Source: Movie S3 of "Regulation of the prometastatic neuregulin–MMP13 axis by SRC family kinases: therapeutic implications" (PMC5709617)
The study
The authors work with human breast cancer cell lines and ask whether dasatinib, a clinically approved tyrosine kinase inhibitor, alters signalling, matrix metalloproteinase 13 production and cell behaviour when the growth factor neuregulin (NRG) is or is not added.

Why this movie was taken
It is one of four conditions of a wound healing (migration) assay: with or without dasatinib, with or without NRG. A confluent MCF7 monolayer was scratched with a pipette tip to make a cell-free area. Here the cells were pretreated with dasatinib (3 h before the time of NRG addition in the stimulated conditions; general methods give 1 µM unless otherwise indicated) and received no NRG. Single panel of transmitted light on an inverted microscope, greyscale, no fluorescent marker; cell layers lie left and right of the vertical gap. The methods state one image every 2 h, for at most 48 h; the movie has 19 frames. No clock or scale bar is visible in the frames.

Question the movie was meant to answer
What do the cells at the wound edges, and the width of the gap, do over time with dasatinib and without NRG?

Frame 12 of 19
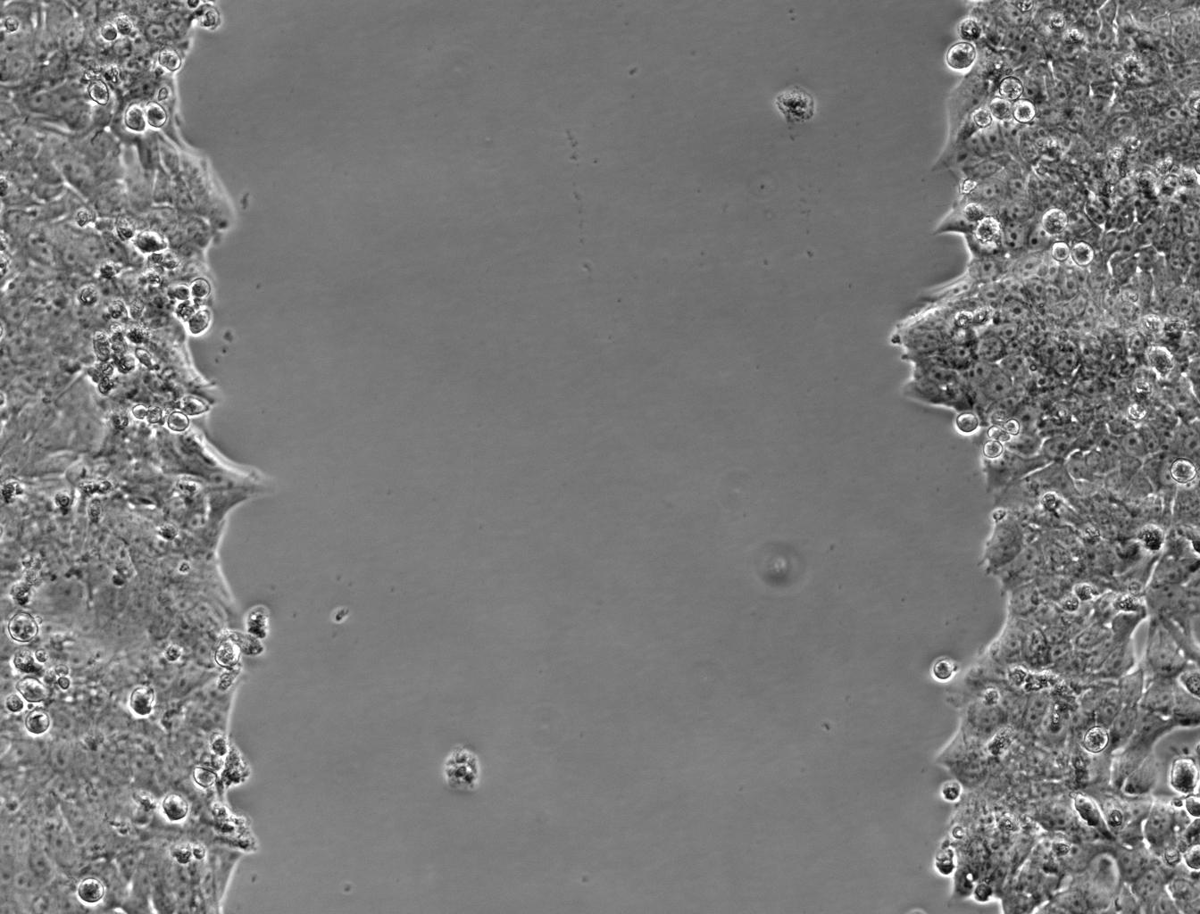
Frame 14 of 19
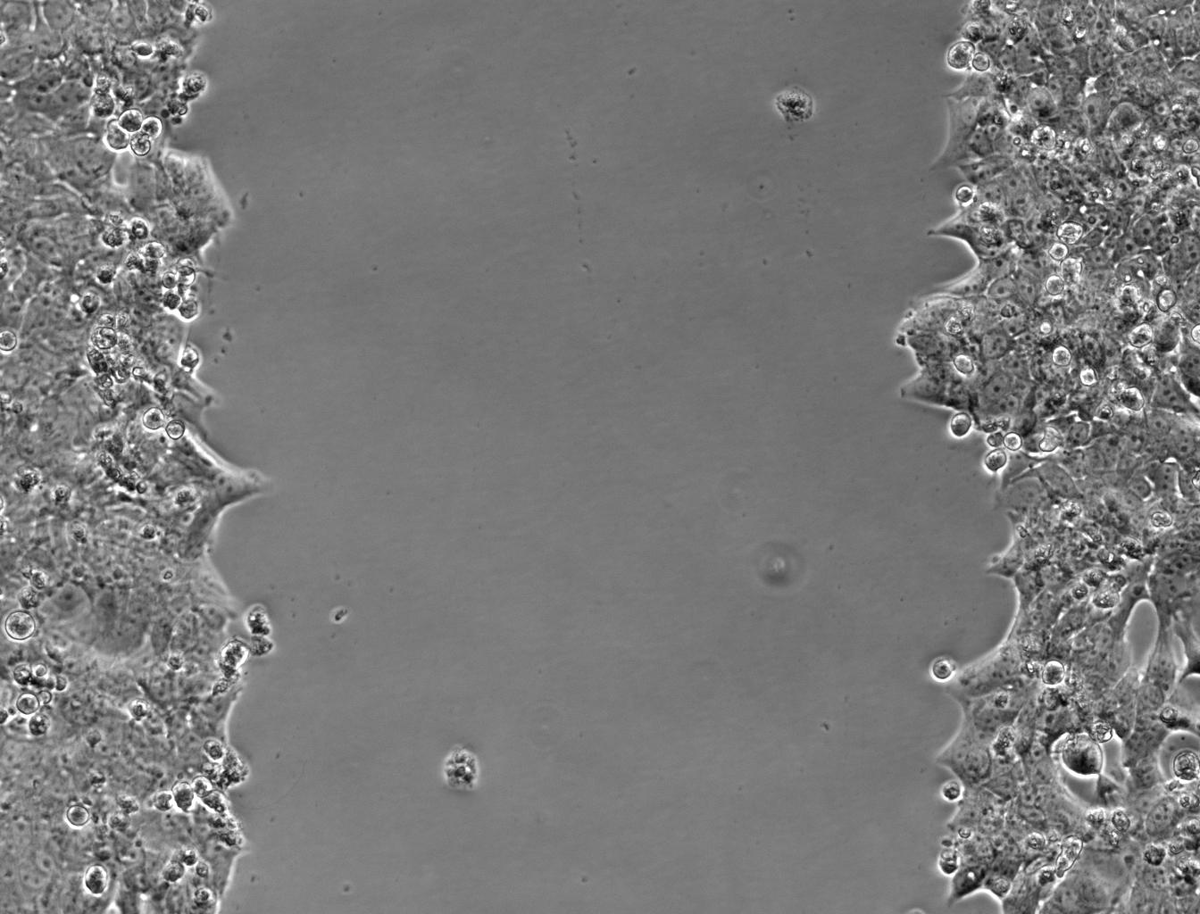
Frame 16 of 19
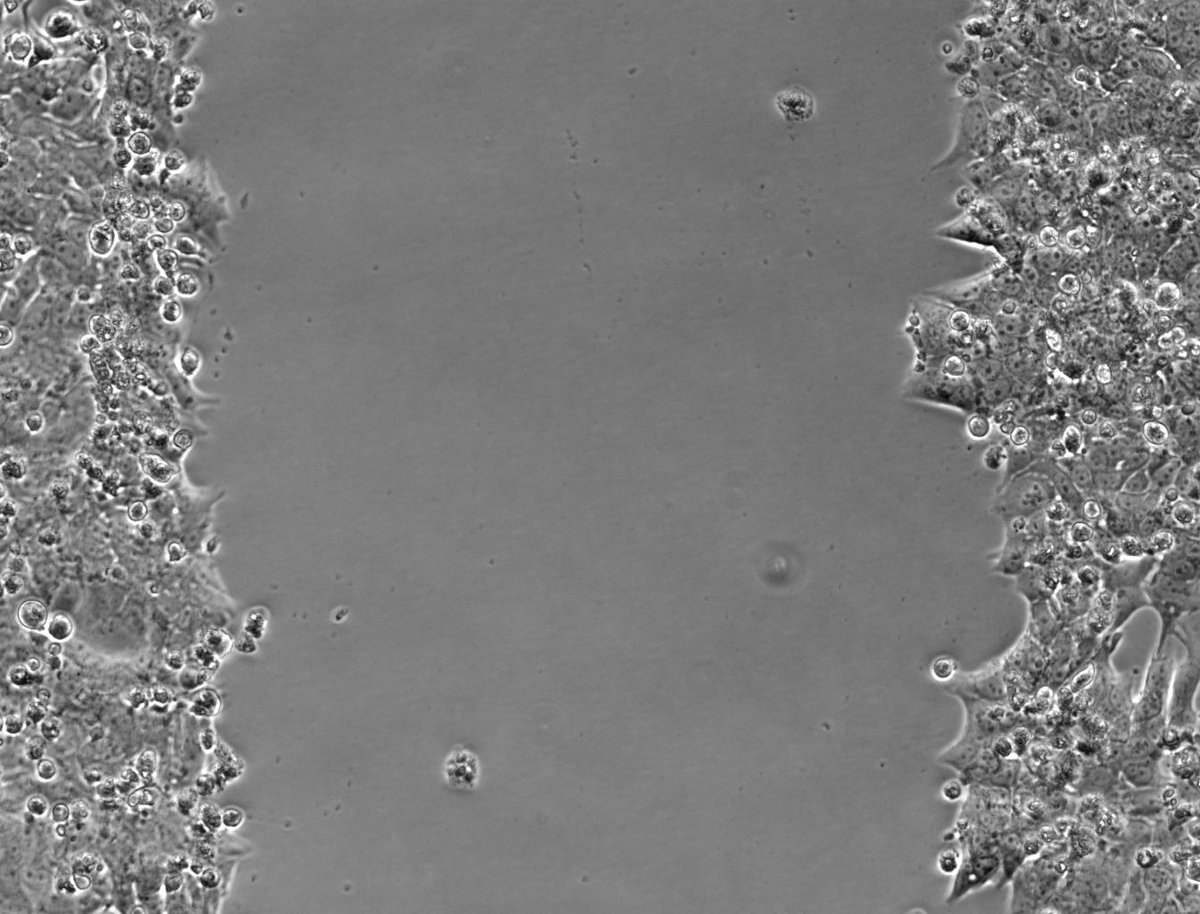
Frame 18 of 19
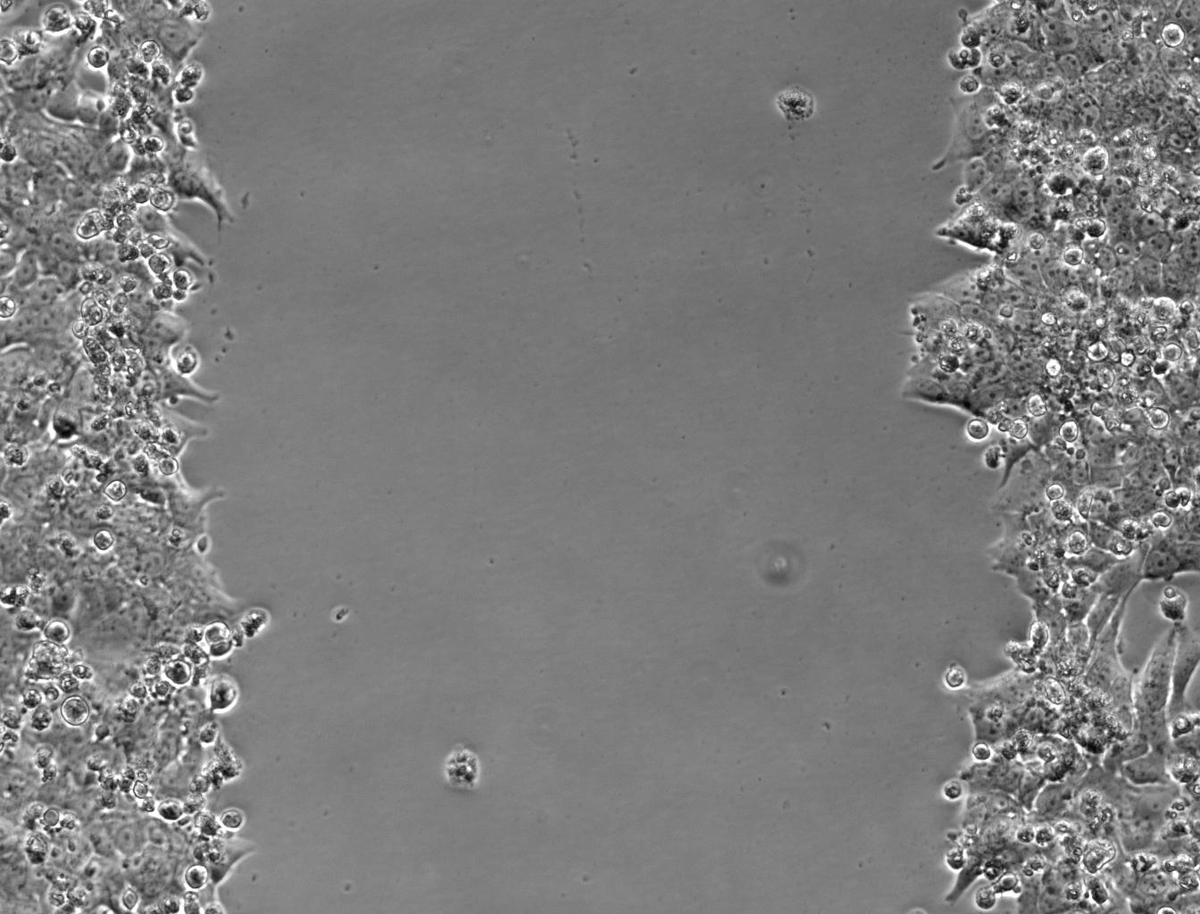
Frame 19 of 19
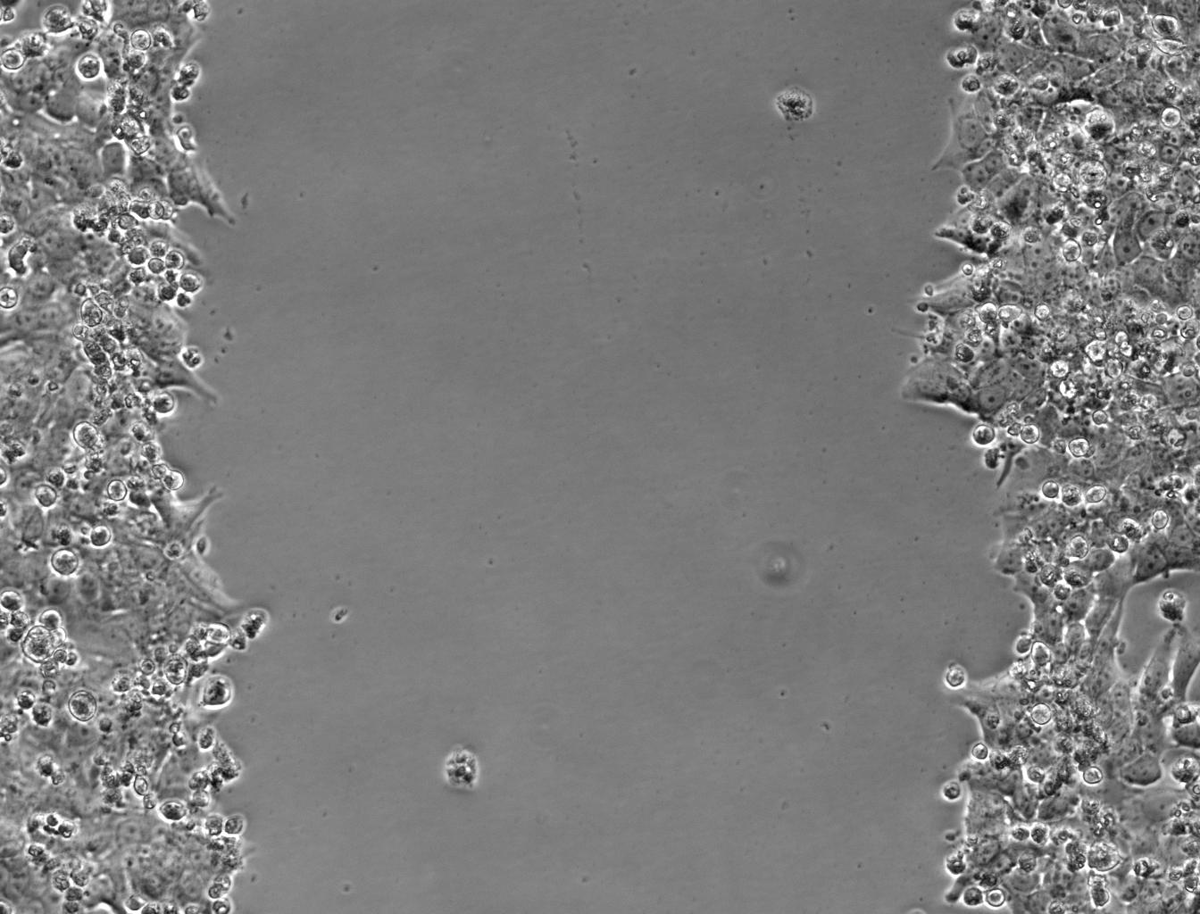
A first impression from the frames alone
A rounding edge cell may precede the deepening of the cleft, which changes from a smooth arc to a sharp crack. Seen: a round cell sits at this margin in frames 12-13, the bay is a deep smooth arc in frame 14, round bodies lie at its inner end in frame 15, and by frame 16 it is a narrow V with a straight bright wall. Inference: when an edge cell rounds it may hand its load to neighbours, so the border first recoils as a tension arc and then splits along a weak cell-cell boundary. That would link late rounding directly to loss of the front. With 2 h sampling the order is suggestive only.

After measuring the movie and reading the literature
A wound-edge notch began before a cell rounded
In a drug-treated breast cancer cell sheet, one notch at the wound edge deepened from a curve into a V, but the notch had begun before the cell next to it rounded up, and rounding came first in only 3 of 16 retreats examined, so the movie does not show that rounding causes such notches.

The claim that rounding causes the notch needs faster imaging, a death or mitosis marker and single-cell ablation. None is possible here. The two tests that could be run, the order in this bay and the order across other retreats, do not support it.

The first reader saw a round cell near the wound edge, then a deep arc, then a sharp V, and proposed that a rounding edge cell hands its load to its neighbours until the margin splits. The shapes are real, in one bay. Between a fixed spike and the large right-hand lobe the margin is curved through frame 14 and a narrow V from 16. Drift and contrast checks do not explain it. The bright straight wall is a phase halo, already bright at frames 12 and 14.

The order is weaker. The bay apex sits at x 941-945 in frames 3-9, moves to 946 and 955 in frames 10-11, then 963, 958, 966, 971 and 981 in frames 12-16, with the spike tip nearly still. The new round body appears at frame 12, just behind an unbroken margin. So deepening began before rounding; only the last arc-to-V step follows it. The body later looks granular and debris lies in the V tip, which fits death, but no marker shows this.

Across the 16 largest persistent retreats in this movie, scored unblinded, 3 are compatible with rounding first (including this bay and one continuing an earlier loss), 4 have a new round body in the same frame, 4 have none, 4 are unreadable because round bodies were already there, and 1 follows a moving round body. In Movie S4, 1 of 8 is compatible with rounding first, 2 are same-frame, 1 shows retreat before rounding and 4 are unreadable. S1 and S2 advance or close and cannot test it. Automated comparison found no excess retreat in this movie and a one-frame excess in S4, but the detector is unspecific.

I favour late loss of spread cells, with rounding and notching as two signs of it; gap area rises only from about frame 13. The four retreats without a new round cell speak against that as a full account. Whether dasatinib matters for the order is untested.

The paper outlines and measures wound area only (Fig. 5B; Fig. S2). Unsealed detachment of dying cells and recoil after edge-cell removal are known elsewhere. What remains new is one example at 2 h sampling.

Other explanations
1. Rounding hands load to neighbours, then a junction splits (first reader), about 15%. For: the f14-16 step follows the f12-13 body; 3 of 16 retreats here and 1 of 8 in S4 (f17 y700) are compatible with rounding first. Against: onset at f10-11; apex not advancing between f12 and f13, 963 to 958, when the cell is roundest; 4 of 16 retreats with no new round body; the lower-right bay stays a smooth arc for f8-19 with a round cell at its tip from f10. New edge-round events show no excess retreat over 3 frames, 1.25 px against 2.59 px at matched sites (95% 0.39-4.75, n=25), but that detector is unspecific.

2. Retreat first, then an under-spread cell rounds, about 15%. For: this bay (f10-11 before f12) and one S4 lobe (retreat and a contracted cell at f12, round cells at f13). Against: 1 of 8 in S4, and 2 h sampling.

3. The f12-13 cell is mitotic, about 5%. For: smooth bright sphere at f13. Against: rough at f12, granular remnant at f14-15, no daughters seen.

4. Mask or optical artefact for the arc-to-V change, about 5%. The bright-wall detail alone is a halo.

5. Undetermined or unrelated coincidence, about 10%: round bodies are common late in the movie, so some will lie near any notch.

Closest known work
Nearest opened: PMC7810754 (passages): apoptotic extrusion in MDCK; on large non-adhesive patches the dying cell detaches without simultaneous sealing by neighbours. Same: a lost cell leaves an unsealed site. Differs: inside a sheet, laser-induced, no free wound edge, no Src inhibitor.

PMC3167843 (opened, passages): removing edge cells with trypsin makes a sheet retract over many cell diameters. Same: recoil after loss of contacts. Differs: trigger, cells, minutes rather than hours, no arc-to-V change.

PMC2713704 (opened, passages): dasatinib in MCF7 gives a slight viability decrease at 48 h, metabolic IC50 12.3 uM; wounds only in MDA-MB-231. Same drug and line; no edge notches. This mild effect is not strong support for wide death in the movie.

PMC13518819 (not opened; abstract opening): rounded goblet cells fracture neighbouring tight junctions. PMC12527913 (not opened; abstract opening): purse-string-like movement at concave edges.

What is left as new: one bay going from arc to V after a near-edge cell rounded, at a wound edge with Src kinases inhibited. No paper with this sequence was found in 9 searches.

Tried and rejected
Two automatic round-cell detectors find the known round cells but also mark hundreds of nuclei and borders, so their null results are weak. The S4 next-frame excess in a check (+1.9 px, control -2.1 to 2.0, p=0.03) favours rounding first; not adopted because several windows were tested, drift there is not fixed to debris, and the 3-frame value is opposite (-4.4).

The first patch scoring used whole-frame drift correction; re-done with debris registration and a persistence rule. One patch I had counted as 'no rounding' (f17 y145) dropped out and is withdrawn. This bay's own f12 step (288 px2) also fell out of the list; its rounding is in the same frame. My earlier statement of 0 cases in S4 was wrong: 1 of 8 is compatible. The other S4 patches: same frame 2 (f10 y528, f18 y253), retreat before rounding 1 (f12 y683), unreadable because round bodies were already there 4 (f4 y526, f17 y589, f18 y595, f18 y793). Scoring was unblinded, by one observer.

Apex depth after f16 was rejected (mask misses the slit). Global focus change tested, not supported.

